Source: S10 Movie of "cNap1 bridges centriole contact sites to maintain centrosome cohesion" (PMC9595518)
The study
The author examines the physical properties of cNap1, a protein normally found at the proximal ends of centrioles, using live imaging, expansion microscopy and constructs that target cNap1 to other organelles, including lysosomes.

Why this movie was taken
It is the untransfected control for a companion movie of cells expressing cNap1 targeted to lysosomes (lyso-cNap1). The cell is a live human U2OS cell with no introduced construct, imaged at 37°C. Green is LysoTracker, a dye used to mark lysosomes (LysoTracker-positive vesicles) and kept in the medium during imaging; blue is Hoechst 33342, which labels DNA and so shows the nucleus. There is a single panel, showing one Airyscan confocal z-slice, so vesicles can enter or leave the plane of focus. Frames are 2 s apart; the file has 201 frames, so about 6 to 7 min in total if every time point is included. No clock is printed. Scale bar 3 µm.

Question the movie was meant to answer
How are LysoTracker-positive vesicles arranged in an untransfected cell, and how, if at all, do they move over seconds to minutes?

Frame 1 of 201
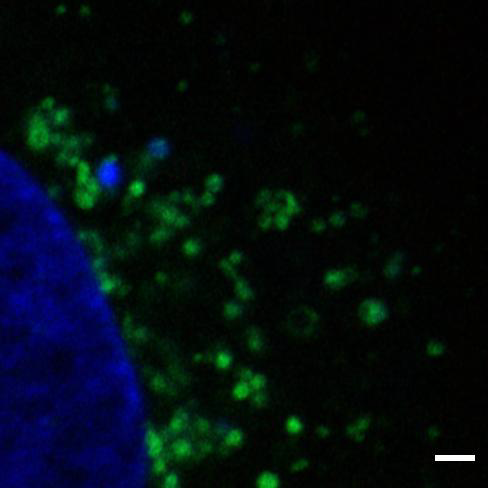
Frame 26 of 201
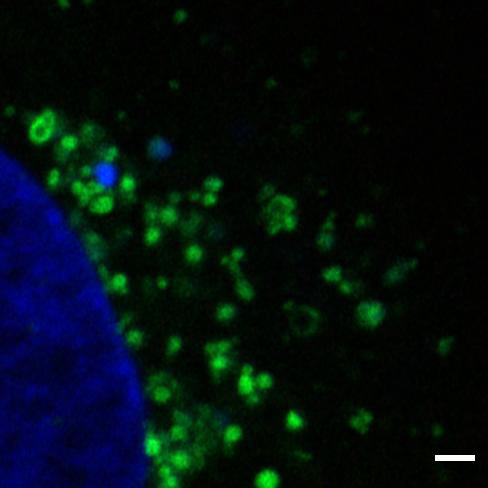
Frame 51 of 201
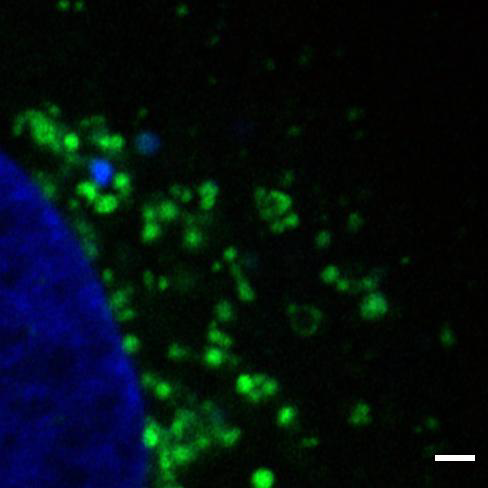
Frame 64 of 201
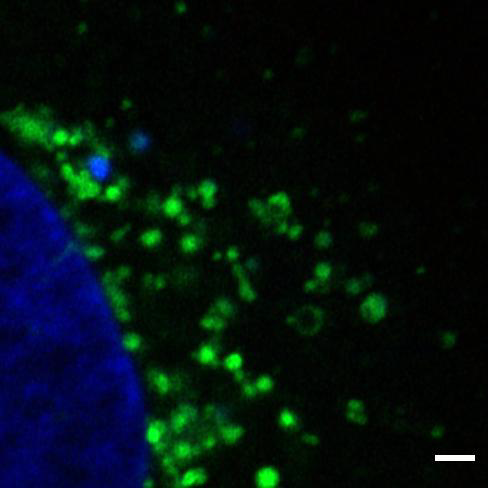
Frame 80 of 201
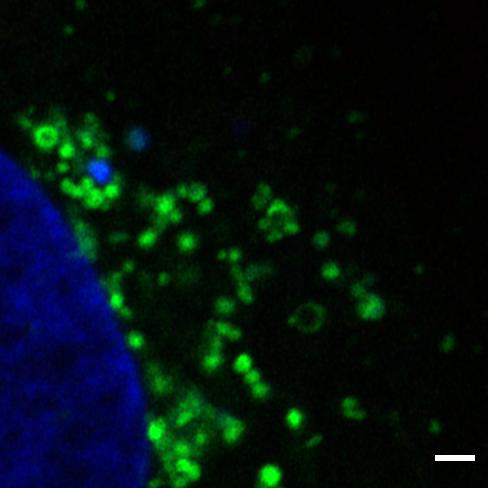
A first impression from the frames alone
Lysosomes stay gathered around one Hoechst-bright body but not around its paler counterpart. Seen: lysosomes form a crescent, a fuller ring, then an open arc around the brightest Hoechst body throughout the movie, and some move with it near the end. The paler Hoechst vesicle, only a few µm away, stays largely isolated throughout. Crowding near the nucleus could explain part of this, but the difference suggests something specific to the bright body. Inference: it could be condensed DNA, such as a micronucleus fragment or engulfed debris being targeted by lysosomes, or a strongly dye-loaded lysosome that is simply part of the perinuclear crowd. Its Hoechst signal exceeds that of the nucleus, so ordinary micronuclear chromatin is not an obvious fit.

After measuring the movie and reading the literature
Lysosomes crowd one Hoechst-bright spot, probably by location
In one untransfected human cell, acidic vesicles stay packed around one very bright blue-stained body near the nucleus while one paler body farther out stays alone, but the packing is no greater than around typical vesicles followed at the same distance from the nucleus.

Tests the claim needs and that cannot be run: a DNA marker, a no-Hoechst control, and many bright and pale bodies. There is one of each, in one cell. The test that could be run, crowding against position-matched lysosomes followed over time, came out against anything special about the bright body.

The arrangement itself is real. Through 201 of 201 frames lysosomes lie around the brightest blue body, with a green shell at 1.2-1.8 µm and a median three quarters of its circumference covered. Around the pale body green falls to background and coverage is zero. The crescent and late chain are easy to see.

The two bodies live in different places, 3.4 and 8.1 µm from the nuclear edge. In 40-frame windows the bright body is more crowded than 5/14, 8/12, 7/10, 13/13 and 4/16 lysosomes at its own nuclear distance, 37 of 65 overall. Only frames 121-160 stand out. Single-frame ranks were higher, 80th to 90th percentile, and count the other way. The pale body is emptier than 35 of 35 controls, so what is odd is its isolation, which nuclear distance alone does not explain. Neighbours move with the bright body about as they do with ordinary lysosomes, and a rosette without obvious blue occurs in the same cell.

What the bright body is remains untested. It exceeds the nucleus in blue but is clipped. Its blue signal shrinks over the movie, as does that of the pale body and of lysosomes, while nuclear blue holds steady. That leans towards dye or autofluorescence in a degradative compartment; Hoechst loading or focus could mislead. The pale body's green core suggests that it is an acidic vesicle (inference). Debris, transfection complexes or a chromatin fragment remain possible.

No opened movie repeats it cleanly (0 of 3). S9 has one isolated blue-bright spot without a shell and one inside a cluster made by lyso-cNap1; S11 and S12 lack lysosome dye.

The paper uses the movie for lysosome spacing and mobility; Fig 5 and S3 Fig, including S3H without Hoechst, show no such comparison. Lysosomes beside micronuclei are already known in fixed cells (PMC3967805), and around autophagosomes (PMC9055556). What remains new is a single live example, adequately explained for the bright body by its place in the perinuclear crowd.

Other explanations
1. Lysosomes recruited to extranuclear DNA (micronucleus or chromatin fragment), about 12%. For: precedent in fixed cells (PMC3967805); brightest blue object in the field; persistent surround; 13/13 in frames 121-160. Against: ordinary crowding in the other 4 of 5 windows; fades unlike the nucleus. Needed DNA marker not available.
2. Engulfed debris or transfection DNA complexes with lysosomes docking on them, about 13%. For: compact, at most about 1.5-1.65 µm wide, brighter than chromatin; Lipofectamine 3000 used about 18 h before imaging of constructs. Against: nothing says this untransfected cell met transfection mix; cargo unlabelled; crowding ordinary.
3. Display artefact only, about 3%. Clipping exaggerates contrast, but both bodies and the green arrangement are plain in separate channels.
4. Lysosomes round an autophagosome, about 2%; precedent PMC9055556; no autophagy marker here.
The identity rivals overlap with the position reading: a DNA-containing body could simply sit in the crowd.

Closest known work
Nearest: PMC3967805 (opened). Lamp1 and LC3 lie adjacent to or around CHMP4B-positive micronuclei in HeLa and lens cells. Same: lysosomes beside an extranuclear DNA-stained body. Differs: fixed cells, markers used, no bright-against-pale comparison. What would be left as new is only a live view of persistence and a bright/pale difference, n=1 each, identity unknown.
PMC9055556 (opened): several lysosomes cluster round one autophagosome before fusion. Same geometry; autophagosome cargo, induced autophagy.
PMC6413746 (opened): extranuclear DNA co-localises with LC3 and LAMP1 in aged fibroblasts. Same theme; fixed staining, no ring.
PMC12869639, PMC5596573, PMC3485219: search entries only, not opened.

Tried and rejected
Co-movement against fixed patches elsewhere looked striking (0.55 and 0.36 against 0.09 and -0.07) but largely vanished against neighbours of ordinary lysosomes (0.57 against 0.47, overlapping intervals). Single-frame ranks (80th-90th percentile) suggested mild enrichment; following controls through time reduced it to 37 of 65. Core intensity was not used for fading of the bright body because of clipping. Searches on Hoechst in lysosomes and autofluorescence gave no direct match.

